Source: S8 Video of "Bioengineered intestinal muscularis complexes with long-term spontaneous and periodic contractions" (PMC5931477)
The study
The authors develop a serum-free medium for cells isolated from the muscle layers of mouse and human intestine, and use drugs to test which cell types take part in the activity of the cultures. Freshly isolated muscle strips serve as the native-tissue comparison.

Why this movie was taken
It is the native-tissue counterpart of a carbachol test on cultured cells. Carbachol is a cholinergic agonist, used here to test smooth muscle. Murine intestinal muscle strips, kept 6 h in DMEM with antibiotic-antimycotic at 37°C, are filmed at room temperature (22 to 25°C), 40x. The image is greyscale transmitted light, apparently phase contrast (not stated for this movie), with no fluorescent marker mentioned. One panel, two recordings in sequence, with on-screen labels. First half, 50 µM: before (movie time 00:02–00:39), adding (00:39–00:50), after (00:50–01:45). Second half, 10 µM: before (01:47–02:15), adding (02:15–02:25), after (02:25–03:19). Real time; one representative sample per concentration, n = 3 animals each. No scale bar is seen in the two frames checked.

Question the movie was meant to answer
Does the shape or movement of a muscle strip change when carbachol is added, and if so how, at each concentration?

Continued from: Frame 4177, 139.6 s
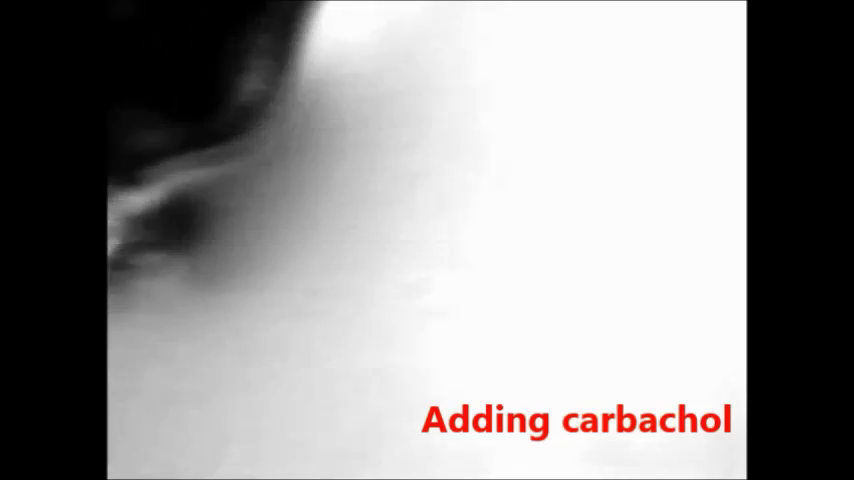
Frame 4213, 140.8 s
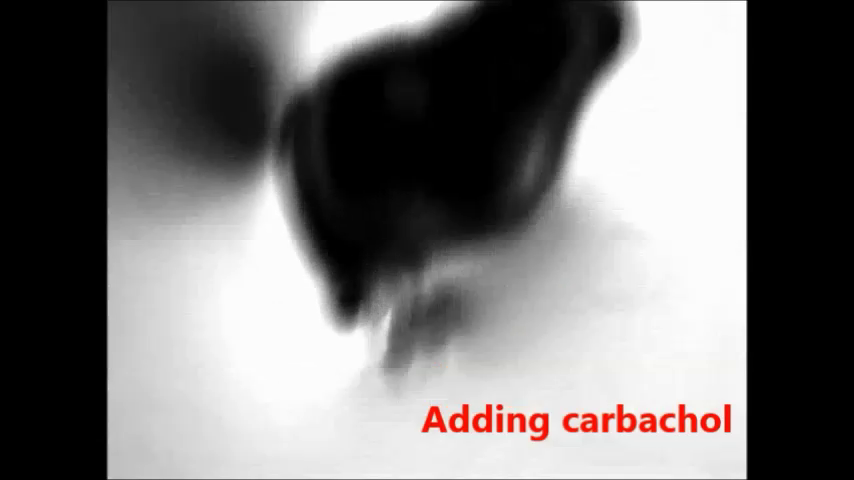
The operator is probably recentring the dish, and the second strip returns without a readable contraction. Up to 140.4 s the dense body, its dark tip and the frayed tag slide back into view together, with the tip-to-tag spacing essentially unchanged. They then shift abruptly in another direction by 140.6 s, and then stop. The soft dark shape now seen beside the strip moves along with them, so the whole field is probably being moved. Shortening would instead change those spacings.

Briefly in focus, the tag resolves into loose rounded clumps under a thin translucent band along the margin, which fits tissue torn during dissection. That damaged edge may not transmit force well. By 140.8 s it is streaked, so its apparent fraying is motion or defocus.

The body is nearly opaque, with only faint traces of translucent patches. Packing of contracting layers could do that, but so could tilt, focus or lighting. Carbachol has probably had several seconds to reach the outer muscle, so early muscarinic activation is plausible but unseen.

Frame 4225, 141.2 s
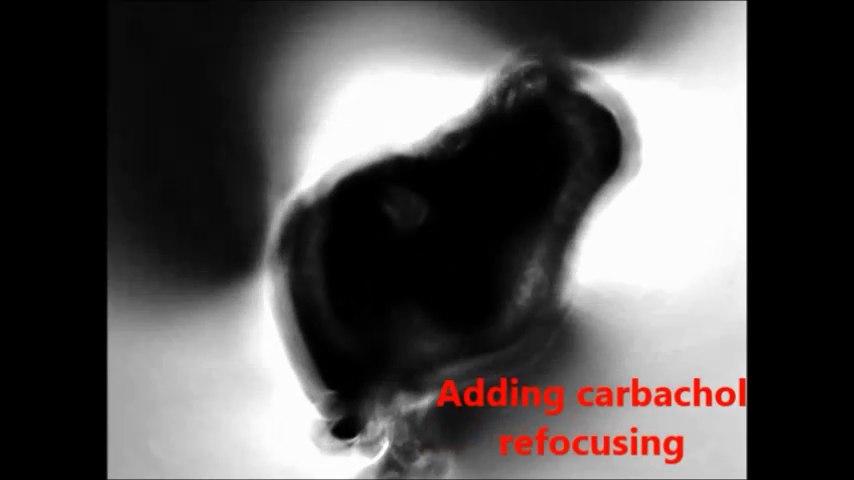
The second strip is back in view but still largely out of focus, with no sign yet that 10 µM carbachol has shortened it. The rounded shoulder, the dark tip, the lobe at the far end and the isolated translucent patch all move the same way by nearly the same distance, mostly by 141.0 s, and then nearly stop. Their spacings are kept, so the operator has moved the field. The jump coincides with the "refocusing" label, so some recording may be missing and the drug exposure could be longer than the clock suggests.

The isolated patch is faintly visible again, so the near-opacity at 140.8 s was mostly blur, not packing of contracting layers. The pale halo around the margin and the looped look of the tag are largely defocus, and neither can be used to measure shortening.

Muscarinic activation of the outer muscle is plausible but unseen. The pose is roughly that of the drug-free strip, but a firm reference for any slow inward pull needs sharper focus.

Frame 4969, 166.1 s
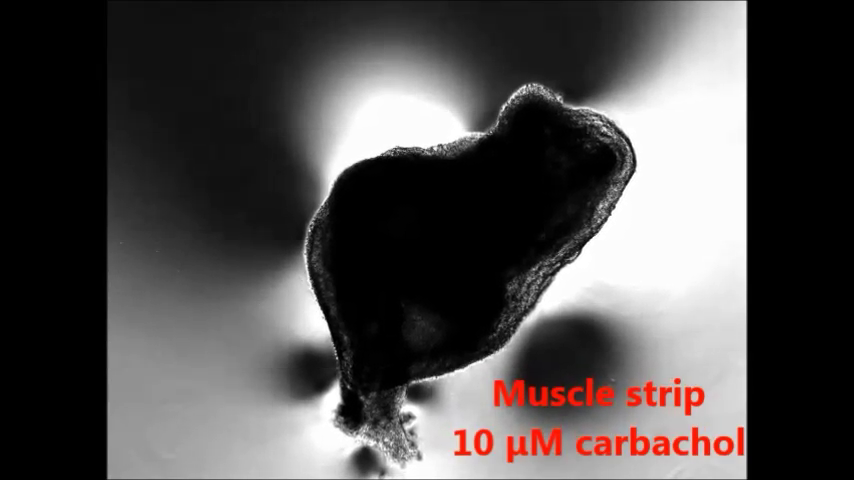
The second strip is now contracting under what is probably the effect of 10 µM carbachol, at first in beats and then smoothly. Focus becomes sharp at about 144 s. The isolated patch dims gradually, is nearly lost between 151.7 and 153 s, returns faintly near 155 s and is gone by about 158 s, as thickening or overlapping muscle covers it. The margin beside the tag and the shoulder are pulled inward in steps at about 152 to 153, 156 to 157 and 160 to 162 s, partly easing back after the first two. These beats come about 4 s apart, close to the drug-free interval, but the first two are clearly larger, and each leaves the strip shorter than before.

From about 163 s the pull is smooth, with no further easing. By 166.1 s the tag's base and the knob are closer by a little under a tenth, and the marginal rim is narrower and concave, so the strip deforms and does not just drift.

Muscarinic drive could first strengthen each slow-wave contraction, by depolarizing the muscle and adding stored calcium, and then fuse them into a sustained contraction as relaxation fails. The patch near the tag dims as shadows deepen, so that is weaker evidence, and slight tilt could contribute.

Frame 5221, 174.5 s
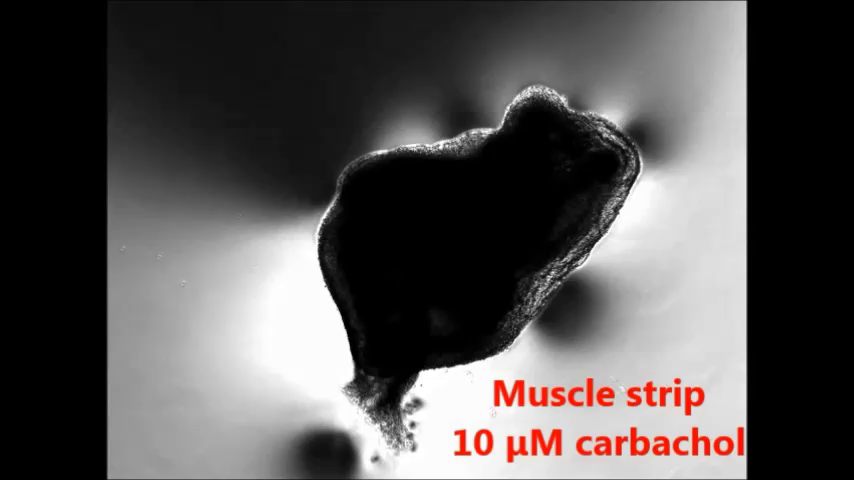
The second strip is still shortening under 10 µM carbachol, now smoothly and with no plateau yet. The tag's base moves toward the knob at the opposite end by roughly another twentieth of the starting length, and the margin beside the tag moves inward farther than the far tip shifts the same way. The whole piece is therefore drifting slightly while also becoming more compact. A shallow dent appears in the rounded shoulder from about 169 s and deepens steadily, so the outline is buckling locally.

Such a dent would fit muscle bundles pulling unequally, perhaps because layers run in different directions or drug reaches the folds at different times. No beat interrupts the shortening over these 8 s, which is more than two cycles of the drug-free rhythm, so the phasic contractions have given way to a tonic one with calcium-driven cross-bridge cycling continuing. Slow rolling of the strip could also expose the dent and its translucent rim. The patch near the tag dims further, but the background light is shifting too, so this does not measure thickening.

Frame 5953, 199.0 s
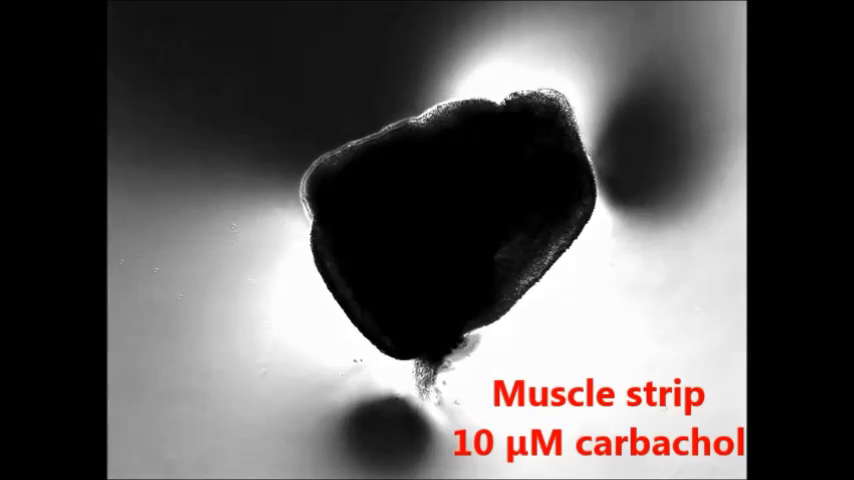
The second strip keeps shortening under 10 µM carbachol, but more and more slowly, changing from an elongated piece to a blunt, compact one. Its tag-to-knob length falls by roughly another tenth of the starting value, nearly all of it by about 186 s, while its width hardly changes. The corner beside the knob swings inward toward the tag, while the knob flattens and the notch beside it fills in. The dent in the shoulder sharpens into a crease, and the tag's base is tucked partly under the body.

Two abrupt steps stand out, at about 177 to 179 s and 183 to 185 s: the shoulder rises as the corner drops, so the piece turns as a whole. A dark halo beside the corner swells at the first step, which suggests that liquid clinging to the tissue slipped or pulled on it; a burst of contraction is possible but less likely. The apparent shortening here is therefore partly rotation.

Between the steps the change is smooth and no relaxation of the length is evident, consistent with sustained cross-bridge shortening held by continuing muscarinic drive. Both strips therefore probably responded tonically. By the end the 10 µM strip is near a plateau in length, although different starting shapes prevent a dose comparison.

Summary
In intact gut, interstitial cells of Cajal (ICC) pace the smooth muscle and enteric nerves set its excitability. Muscarinic receptors, which carbachol activates, raise calcium and drive myosin phosphorylation and shortening.

Before drug, both strips contracted rhythmically: the first about every 4.6 s, most visibly at its curled free end and flap (2–39 s), the second about every 3.5 s, mainly as small opposite changes in two translucent patches (107–135 s). Each addition then displaced the tissue (39.4–41 s; 136.0–141.2 s), probably through fluid flow and repositioning, so those jumps are not contractions.

Under 50 µM, the first strip drew in a free corner mainly before 65 s, rolled a flap margin, reached a plateau by about 80–90 s and held it, with no detectable rhythm, to 104.7 s. Under 10 µM, the second made two or three beats about 4 s apart, partly relaxing after the first two (152–162 s), then shortened smoothly and nearly levelled off after about 186 s. This fits tonic muscarinic contraction replacing phasic activity, with cross-bridge cycling sustained by persistent agonist.

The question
The movie answers largely, for one strip per concentration. Shape and movement both changed after carbachol: rhythmic contraction gave way to slow, sustained compaction over tens of seconds. At 50 µM, the steady-focus change from about 52 to 74 s, held to 104.7 s, is the best evidence, and the earlier rhythmic movement had fallen below about a fifth of its pre-drug size. At 10 µM, tag-to-knob length fell by about a fifth from 145.4 to 199.0 s, and the beats were lost from about 163 s.

Refocusing, rotation (especially at 177–179 and 183–185 s) and liquid pulling on the tissue weaken the measurements. The movie has no vehicle or atropine control. In the study's S15 movie, a strip given 400 µM tetrodotoxin went on beating with no obvious progressive compaction, so handling and added drug solution alone need not cause this response. Carbachol is the probable cause, not a proven one. Different starting shapes prevent a dose comparison.

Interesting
1. The strips bend and crease as they compact (52–74 s; 169–199 s). Longitudinal and circular layers may pull unequally, or damaged regions may transmit less force. Moderate confidence in the deformation, low in the cause. Test with surface markers, separated layers and sections fixed before and after carbachol.

2. In the second strip the first beats after 10 µM are larger than the drug-free ones and appear to fuse into a tonic contraction (152–163 s), while the isolated translucent gap closes with the first of them. Muscarinic drive may strengthen each slow-wave contraction before relaxation fails. Moderate confidence in the beats, low in the mechanism, since drug arrival and tilt are uncontrolled. Test with calcium imaging and force recording during rapid perfusion, with a tracer to follow penetration.

3. Visible rhythm disappears in both strips during carbachol. Tonic shortening may mask continuing ICC slow waves, or carbachol may alter pacing itself. Moderate confidence in the loss of movement, low in its cause, because shape cannot report electrical activity. Test with slow-wave and isometric force recording, using tetrodotoxin, an ANO1 blocker and atropine to separate nerves, ICC and muscarinic drive.

